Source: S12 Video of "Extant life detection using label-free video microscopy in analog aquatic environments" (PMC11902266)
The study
The authors take a field-deployable digital holographic microscope to extreme watery and icy sites, and test whether active motion, shape and optical properties can serve as signs of life without labels.

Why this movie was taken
It is an in situ recording of water from the hypersaline pool at Badwater Basin, Death Valley, a natural mixed sample with no stain. Holograms (405 nm laser) are reconstructed numerically into grey images; contrast comes from absorption, scattering or refractive index. The caption does not say whether this is amplitude or phase, or one depth or a projection. There is one panel. The red arrow, added by the authors, gives the location of one small object they followed; other particles are not identified. Only every other recorded frame is kept, at 7.5 frames per second. The number at top left (0 to 56) appears to be a frame count, not seconds. Scale bar 50 µm.

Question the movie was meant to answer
How does the arrowed object change position over time compared with the other particles, and can its displacement be explained by passive motion such as Brownian motion, flow, sinking or floating?

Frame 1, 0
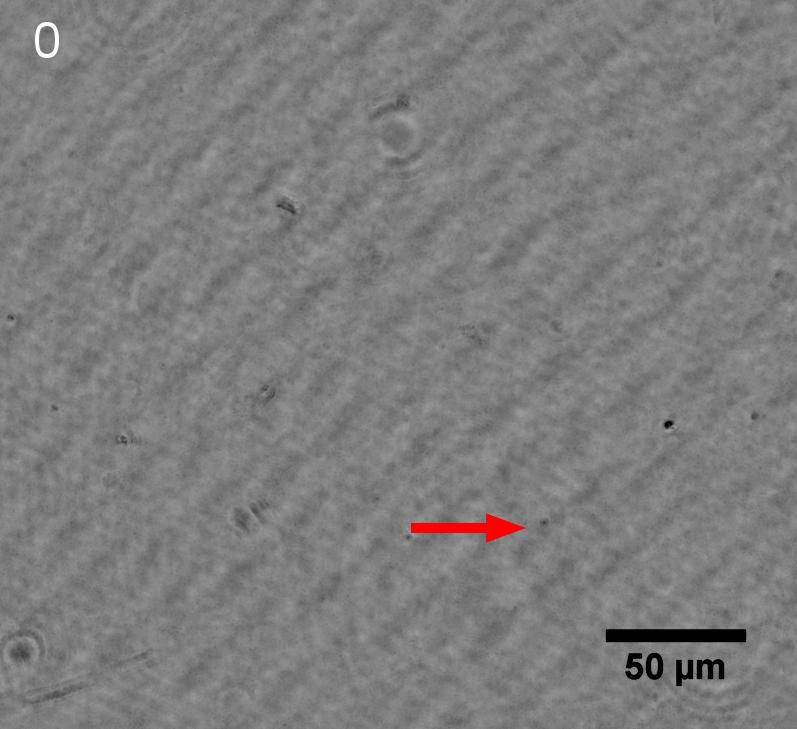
The system is a drop of hypersaline desert brine in which living cells, if present, are mixed with mineral grains and organic debris. In other salt-saturated waters the usual residents are haloarchaea, which swim by rotating archaella, along with halophilic bacteria and sometimes flagellate algae such as *Dunaliella*. They keep their proteins working and their water balanced by accumulating salts or small organic solutes, and rotating or beating filaments lets some of them move toward light, oxygen or nutrients.

At this scale viscosity dominates, so a swimmer must push continuously to keep going. An inert micrometre-sized grain should only jitter, typically around a micrometre in a second, unless flow, sinking or floating carries it, and shared flow should move its neighbours too. The movie tests whether the arrowed object breaks from that passive behaviour.

For now the arrowed object is a faint compact speck, roughly 2–3 µm across, a size that fits a single prokaryotic cell but equally a mineral grain. Around it lie a denser speck, irregular clumps, a long filament-like body and ringed objects probably out of focus, which can serve as passive references if they stay put. No appendage is resolved, and one frame cannot show motility, so whether it is alive remains open.

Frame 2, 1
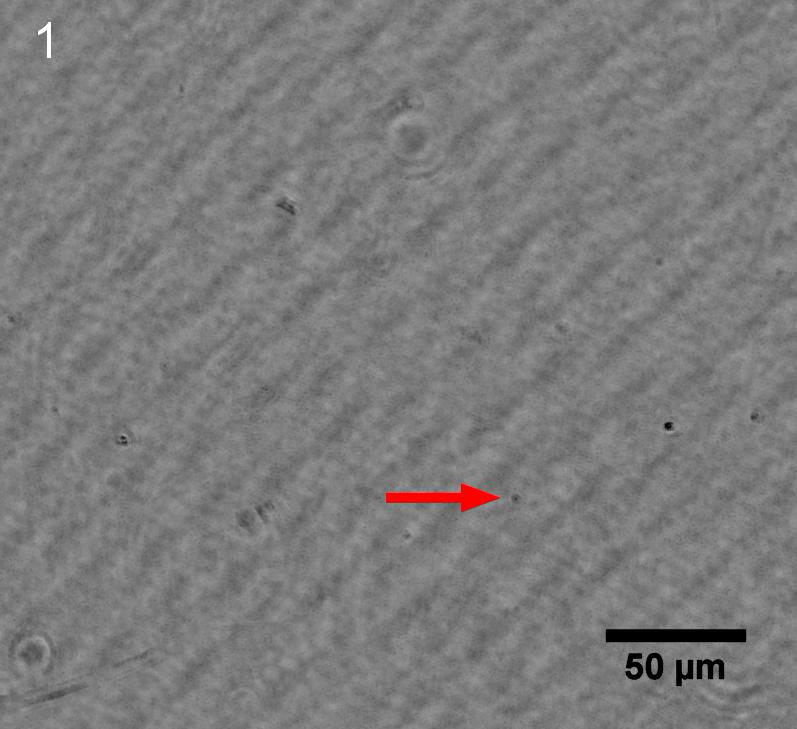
The arrowed object breaks away from its neighbours, as expected of a swimming cell. If the arrow marks the same speck in both frames, it has moved about 13 µm, several times its own size. If one count is one kept frame (about 0.13 s), that is near 100 µm/s; Brownian motion would shift a particle this size well under a micrometre.

The dense speck, the small speck beside the arrow and several clumps barely move, so no current carries the whole sample. The two ringed objects, however, both shift about 4–5 µm, roughly opposite to the arrowed object's sideways movement. They are therefore poor fixed references: either fluid drifts at their depth or the optics shifted.

Rotating archaella or flagella could supply the thrust, but none is resolved. This speed would be high for most cultured haloarchaea and more typical of fast bacteria or small flagellates. One step cannot exclude a local current at the object's own depth.

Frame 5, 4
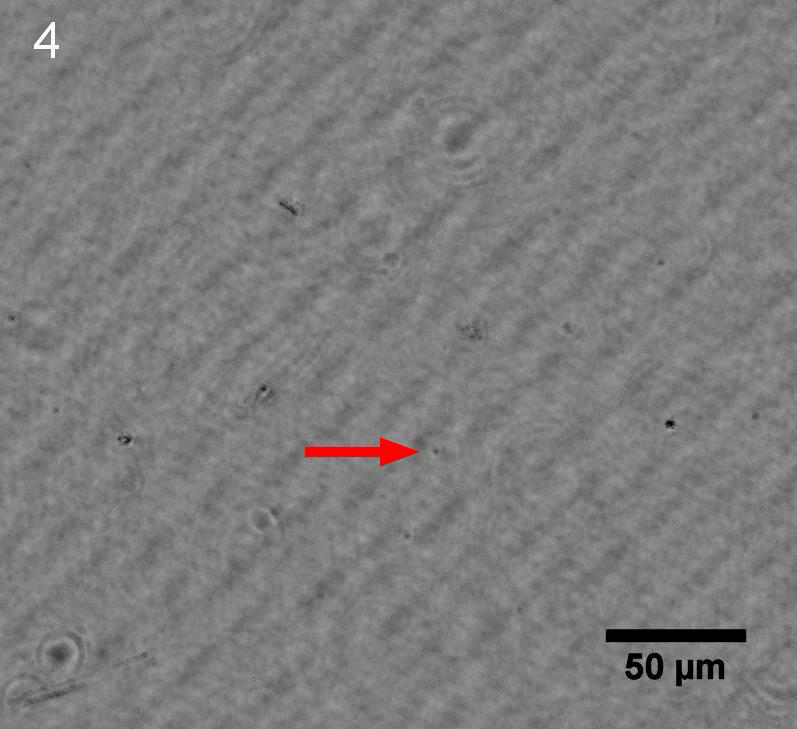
The arrowed object keeps travelling on one nearly straight heading, which is what a cell driven by steady thrust would do. It covers about 33 µm in three counts (roughly 80 µm/s if counts are evenly spaced), in steps of about 14, 7 and 12 µm that all point the same way. Brownian jitter would change direction between steps. The short middle step is probably not the cell pausing: the faster ringed object's step roughly halves then and the slower one's also dips slightly, so a shorter time gap probably explains part of it.

Those ringed objects continue the opposite way, one by about 16 µm and the other by about 9 µm. Unequal rates fit fluid moving at different speeds at different depths better than a simple optical shift. The particles that stay put may be settled on or stuck to the chamber walls, so they do not prove still water, as I implied earlier. The arrowed object runs against the only visible drift, which favours swimming, although a return current at its own depth remains possible.

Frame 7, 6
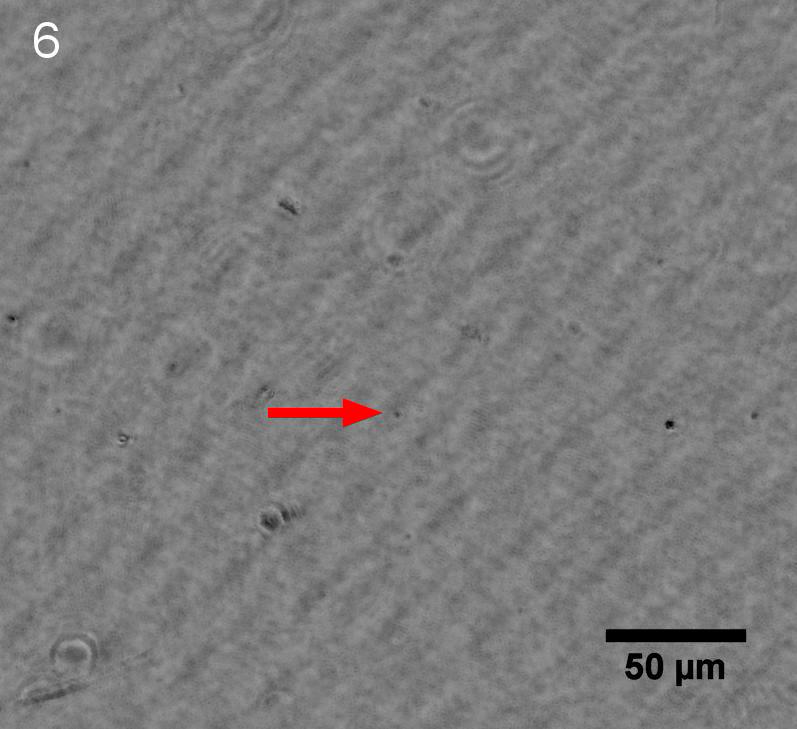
The arrowed object keeps moving as a steadily propelled cell would, covering about 19 µm along a nearly straight line (steps of roughly 11 and 8 µm, or about 70 µm/s if counts are evenly spaced). Buoyancy is far too weak to explain this: a particle 2–3 µm across, even one filled with gas, should rise only a few micrometres per second in brine, and a mineral grain should sink no faster.

The ringed objects drift on at different rates, about 7 and 5 µm, mostly sideways. The arrowed object's path lies some 40–50° away from the reverse of that drift, so a simple return current fits less well, though a curved local flow is still possible.

Several stationary particles change contrast together, more likely a refocus than a change in the particles. The arrowed speck stays compact throughout; if the reconstruction is following its depth, it may also be swimming toward or away from the viewer, making its true path longer.

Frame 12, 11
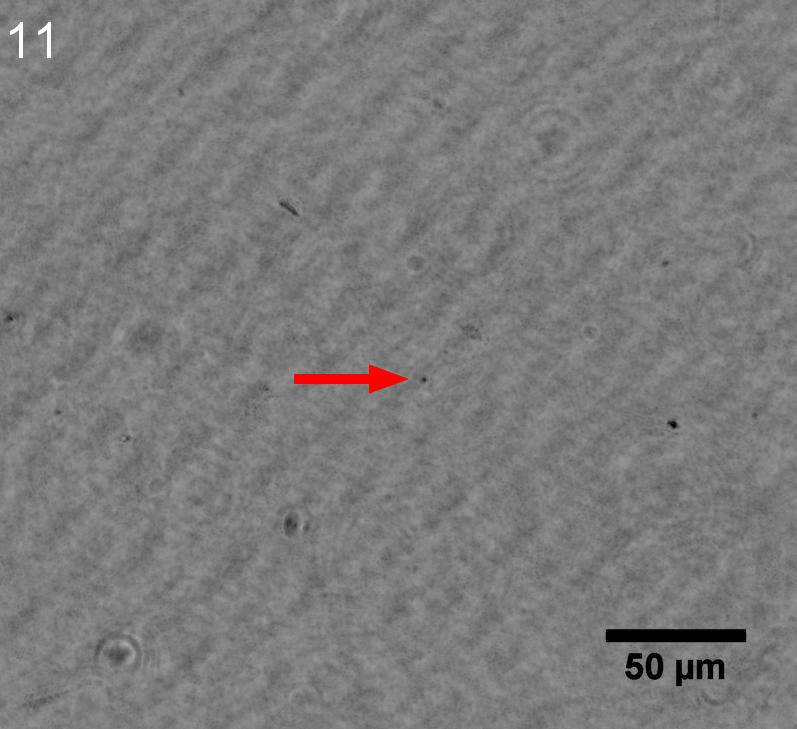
The arrowed object now changes heading while staying fast, as a cell redirecting its own propulsion would. It runs on for about 13 and then 5 µm, nearly reverses for 10 µm, bends sideways for 9 µm, and finally turns through roughly 80° for another 9 µm. The path totals about 46 µm (near 70 µm/s if counts are evenly spaced), yet the net displacement is only about 15 µm. The short step before the reversal may mean the cell slowed, or turned between frames.

The ringed objects keep drifting the same way, by about 25 and 16 µm, without reversing. A steady return current therefore no longer fits; a small changing eddy is hard to rule out but unlikely where viscosity dominates.

In cultured haloarchaea, reversing archaellar rotation reverses swimming, and some marine bacteria reverse and then flick sideways. This cell might do something similar, but a turning flagellate fits too, and no stimulus is visible.

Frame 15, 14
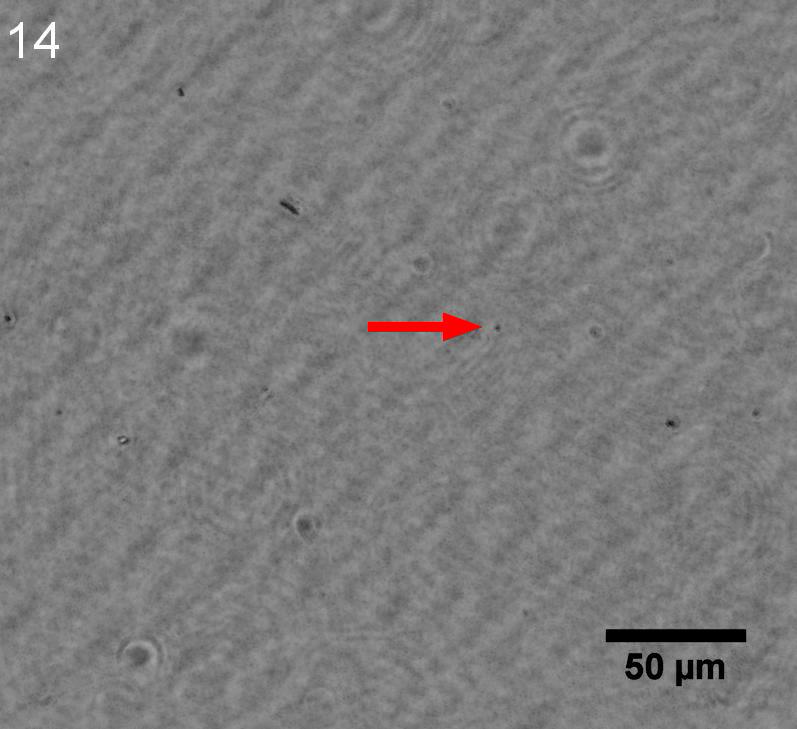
The arrowed object keeps its pace but now steers round a smooth bend, as a cell under steady thrust can while its heading turns. Its three steps (about 8, 11 and 15 µm) rotate progressively from mostly across the ringed objects' drift to nearly along it. It covers about 34 µm, near 85 µm/s if counts are evenly spaced.

Flow could now help it. The drifting bodies advance between about 2 and 16 µm in the same sideways direction, as in sheared flow, and the largest step comes when one ringed object also speeds up. Some of the apparent acceleration is therefore probably drift or uneven timing. That drift cannot explain about 18 µm of crosswise travel, so propulsion remains the better reading.

The object also passes the stationary clump without visibly stopping or sticking, and may be at another depth. Shear, a nearby surface or a cell's own steering could each bend such a path; these frames cannot separate them.

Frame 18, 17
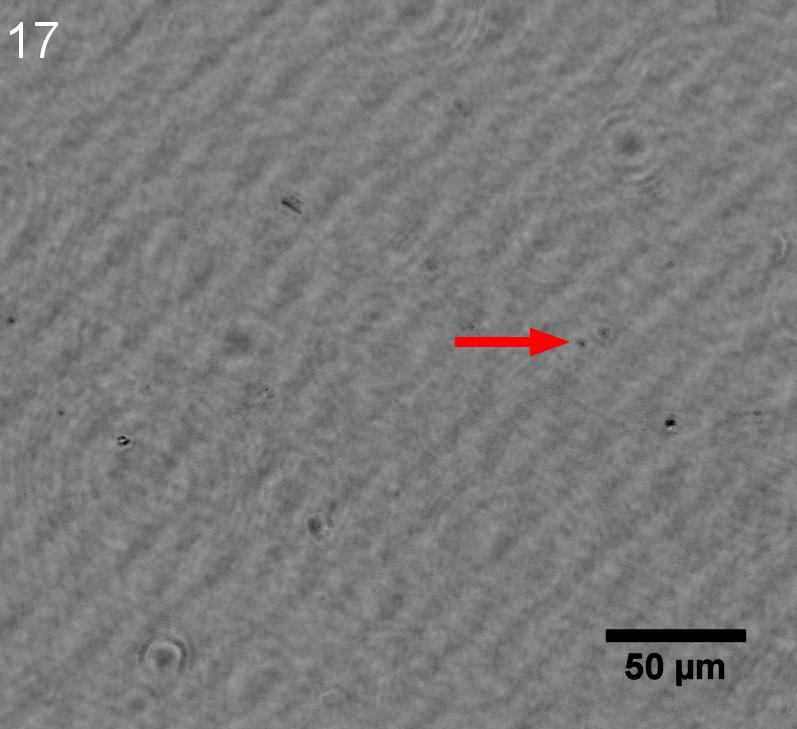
The arrowed object keeps swimming, probably, but it now runs mostly with the drift, so this stretch alone is weaker evidence for propulsion than its earlier reversal. It covers about 31 µm (near 78 µm/s if counts are evenly spaced), against at most about 17 µm for any drifting body. It also closes on a slow particle ahead of it, cutting the gap from about 35 to 9 µm while that particle moves only 3–4 µm. A faster layer of fluid could carry it, since its depth is not shown.

Its steps of about 9, 10 and 12 µm are probably not a cell accelerating: the ringed objects' steps lengthen by roughly half in the last count too, so a longer time gap or faster flow would explain both. Its heading does swing by nearly 30° across the drift axis, ending about 20° off, while its neighbours stay on theirs. That gentle turn fits a steering or slightly asymmetric swimmer, and no response to the particle ahead is visible.

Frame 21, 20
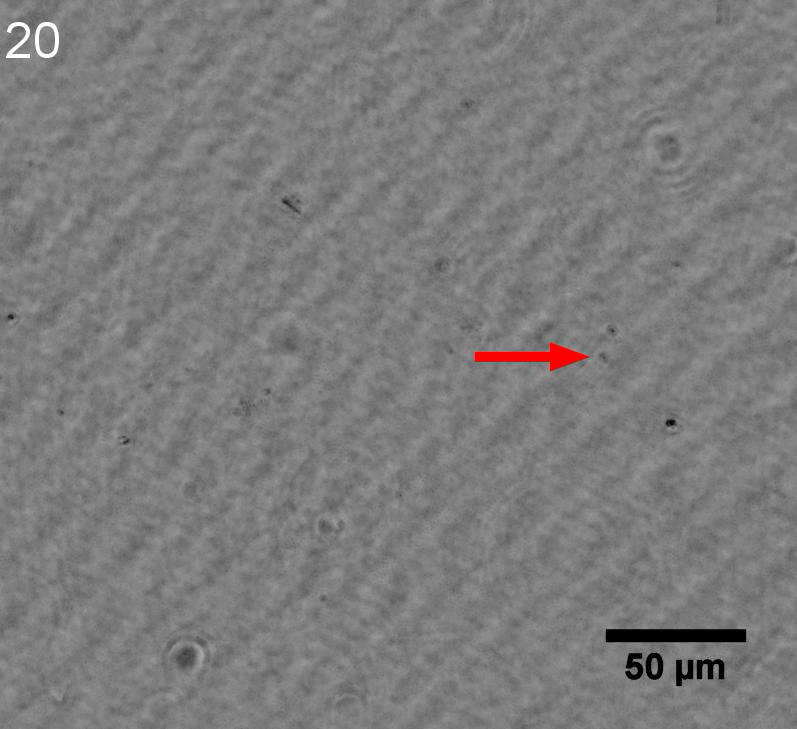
The arrowed object makes a second near-reversal, most simply explained by a swimming cell redirecting its thrust. It advances about 9 and 6 µm with the drift, then turns through roughly 155° and runs back about 7 µm. The ringed objects meanwhile continue forward, taking their longest steps, about 6 and 3 µm, just as it turns back. This restores the case for propulsion that the last stretch weakened: a faster layer of the same flow cannot carry it backward.

It also passes within about 7 µm of the slow particle ahead, then returns past it, while that particle creeps forward about 3 µm without reversing. Their depths may differ, so neither contact nor avoidance can be inferred.

The short step before the turn coincides with shorter drift steps, so it need not mean the cell braked. Two reversals about 11 counts apart suggest repeated reorientation, perhaps by reversed archaellar or flagellar rotation, but neither a regular rhythm nor a trigger is shown.

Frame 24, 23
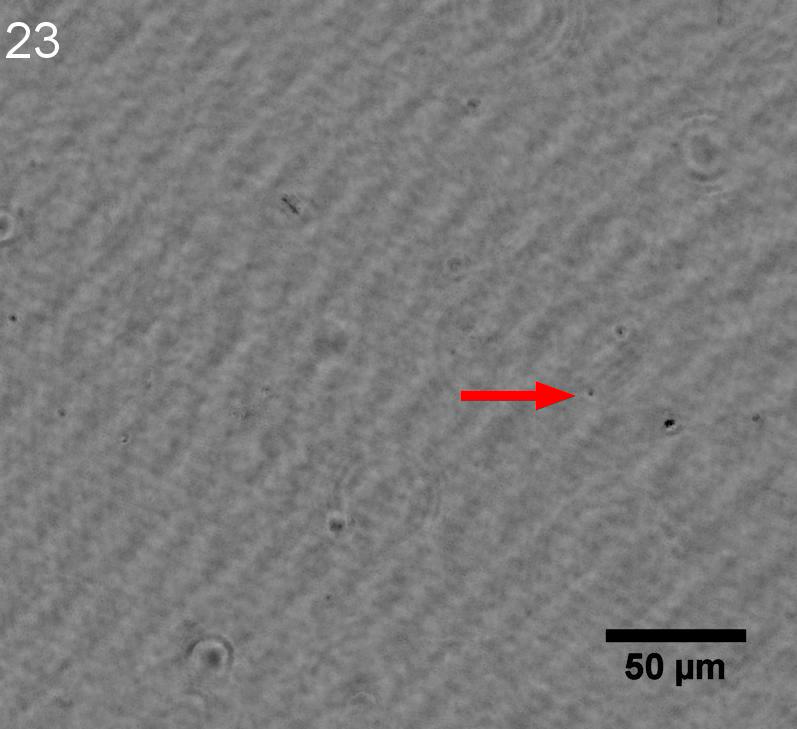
The arrowed object carries its reversal through and then turns sharply again, as a cell that repeatedly redirects its own thrust would. It runs back against the drift for about 4 and 7 µm, then swings through nearly 90° and covers another 7 µm, mostly across the drift. The ringed objects meanwhile move forward about 13 and 9 µm, and no drifting body shifts noticeably sideways, while the arrowed object gains about 12 µm in that direction. The backward run lasts several counts, so it is not one stray jitter.

The path totals only about 18 µm, near 45 µm/s if counts are evenly spaced, slower than before. An opposing current could explain this, as could weaker thrust or travel in depth. The last step is long relative to the drift steps, so the cell probably regained speed over ground once it stopped heading upstream.

A reversal followed by a sideways turn also occurred around clock 8–11. It loosely resembles the reverse-and-flick of some marine bacteria, but two examples without a resolved filament cannot identify the mechanism.

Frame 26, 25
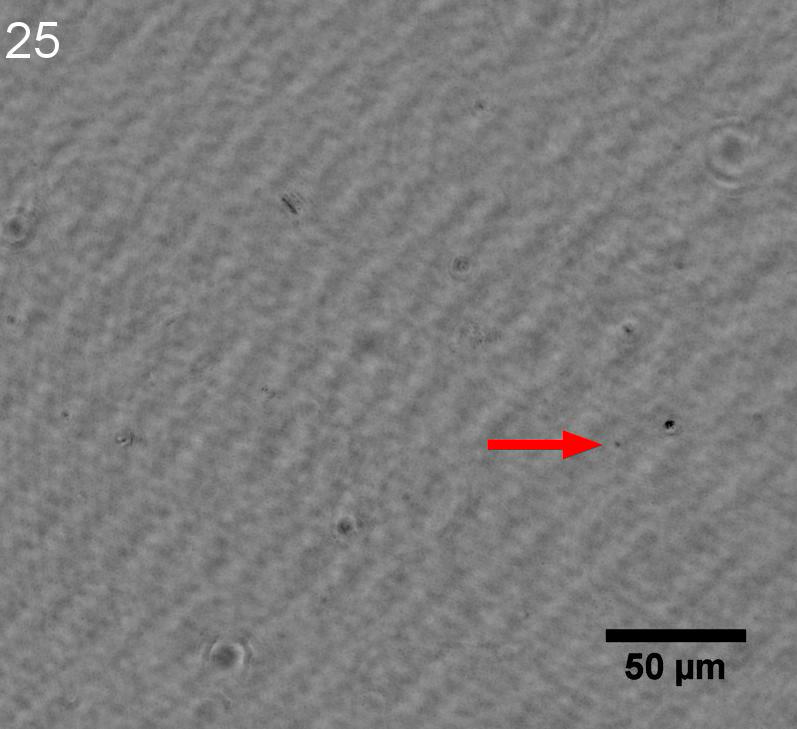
The arrowed object drives nearly straight across the current, as a cell in a steady run between turns would. Its two steps, about 10 and 11 µm, differ in heading by only a few degrees, and its roughly 21 µm path gives near 78 µm/s if counts are evenly spaced. About 18 µm of that lies across the drift, while no drifting body shifts sideways by more than a micrometre or two. Its other 10 µm, along the drift, matches the faster ringed object's 10 µm, so the fluid may supply that part while the cell's thrust points almost directly crosswise.

That implies swimming at about 9 µm per count. Adding the ringed objects' drift to the slower upstream run before clock 23 gives a similar 7–11 µm, so an opposing current now explains the slowdown better than weaker thrust, provided the object shares their flow. The drive could therefore be constant while only its direction changes. No appendage is resolved, so the type of cell stays open.

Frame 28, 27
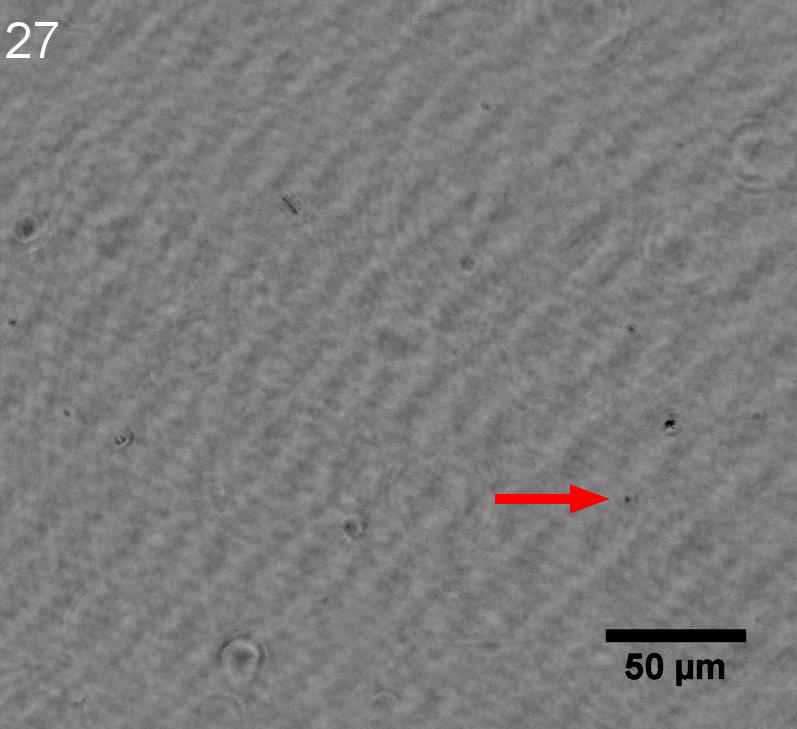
The arrowed object extends its run across the current, as a cell between turns would. It covers about 20 µm in two nearly equal, collinear steps (near 75 µm/s if counts are evenly spaced), bringing this crosswise run to nearly 40 µm since clock 23. Drifting bodies again slide only sideways, so their shared flow cannot supply this motion.

The object gains only 3–4 µm along the drift, against 10 before, although the faster ringed object still advances about 8–9 µm. My earlier conclusion that thrust pointed almost directly crosswise therefore relied too much on that object's flow. The cell may have turned roughly 20° toward upstream, or entered slower fluid like that around bodies moving 2–5 µm.

Thermal rotation should turn a body 2–3 µm across by only some 10–20° in half a second. It could cause this slight bend, but hardly the earlier abrupt reversals, which probably needed the cell's motor.

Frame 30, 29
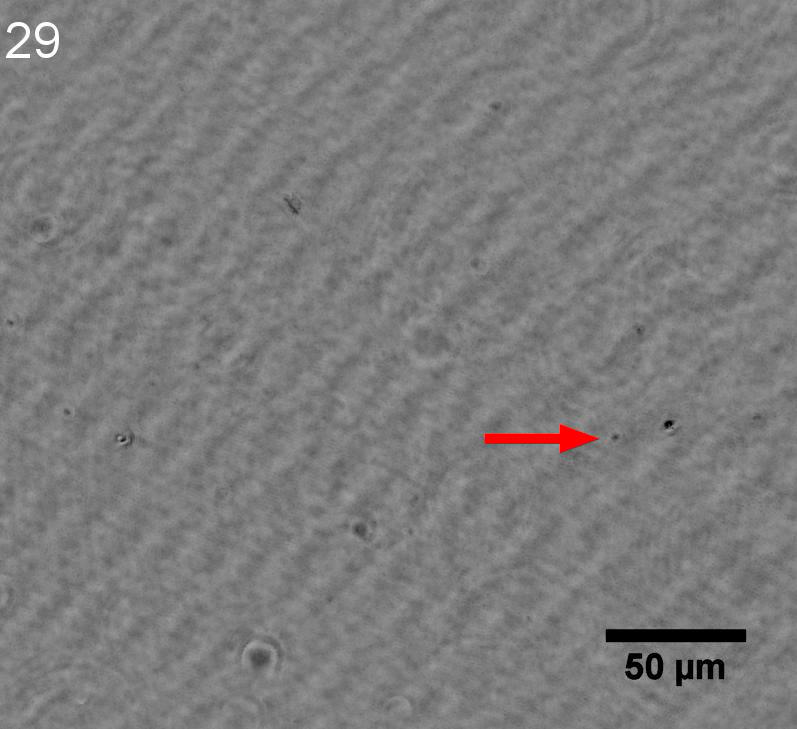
The arrowed object reverses almost completely and heads back across the current along its own track, as a cell switching the direction of its thrust would. It turns through about 175° within the first count, then covers about 9 and 13.5 µm the opposite way, both new positions lying within about a micrometre of its outward path. Drifting bodies keep advancing about 3–12 µm downstream and none follows it across, so no flow seen here could carry it out and back. In *Halobacterium*, reversing archaellar rotation makes a swimming cell back up (PMC4307647), and a marine bacterium can do the same with its flagellum; this cell's motor is not resolved.

A drift pushing sideways on the cell would have shifted the return leg downstream of the outward one. No such shift appears, so the cell probably swims in slower fluid than the ringed objects. The 4–5 µm it gains against the drift mostly reflects the slant of the track it retraces, not upstream steering.

The second step is about half as long again as the first although the drift steps are nearly equal. The reversal fell inside the first count, so part of that step was probably spent finishing the outward run. Drifting bodies also step farther than usual in both counts, so longer time gaps may exaggerate the cell's speed. This is the third near-reversal, after about clocks 8 and 19.

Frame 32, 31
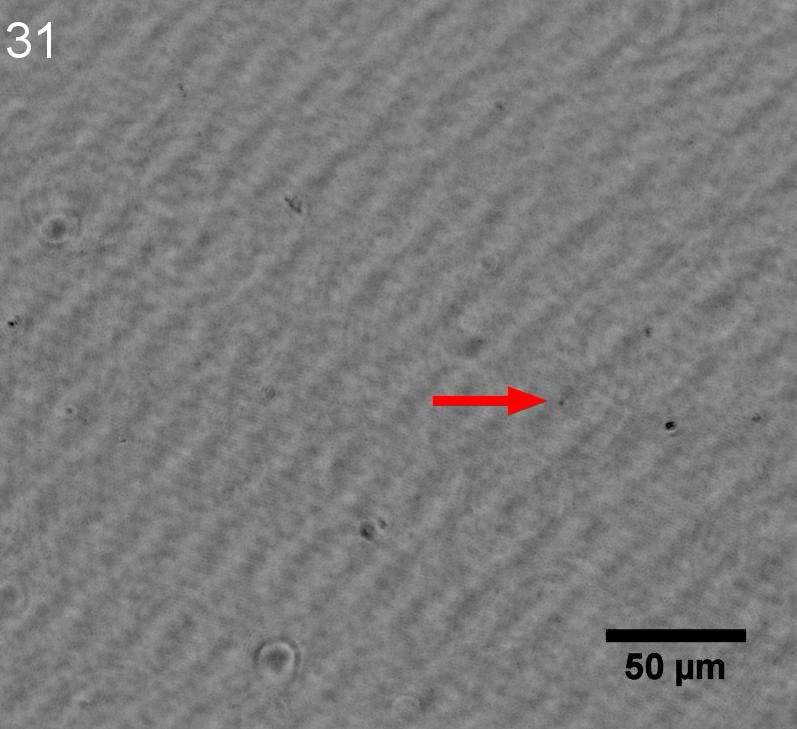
The arrowed object leaves its retraced track and curves round to head mainly upstream, as a cell steering under its own thrust would. Its first step still lies within about 2 µm of the outward path, and the second breaks away. It covers about 8 and then 15 µm (near 85 µm/s if counts are evenly spaced), gaining roughly 19 µm against the drift and 12 µm across it, while drifting bodies are carried the other way. Passive carriage by the flow seen here cannot do this.

Its heading rotates the same way through nearly 60° in these two counts. Thermal rotation, which should turn a body this size by only 10–15° in that time, probably cannot account for it; asymmetric thrust, active steering or shear fits better. As after the earlier reversals, a sideways reorientation follows the backing up, but here it is a bend spread over two counts. One upstream turn does not show that the cell senses flow.

The longer second step need not mean harder swimming: several drifting bodies also lengthen their steps, though not all do, so a longer time gap may contribute.

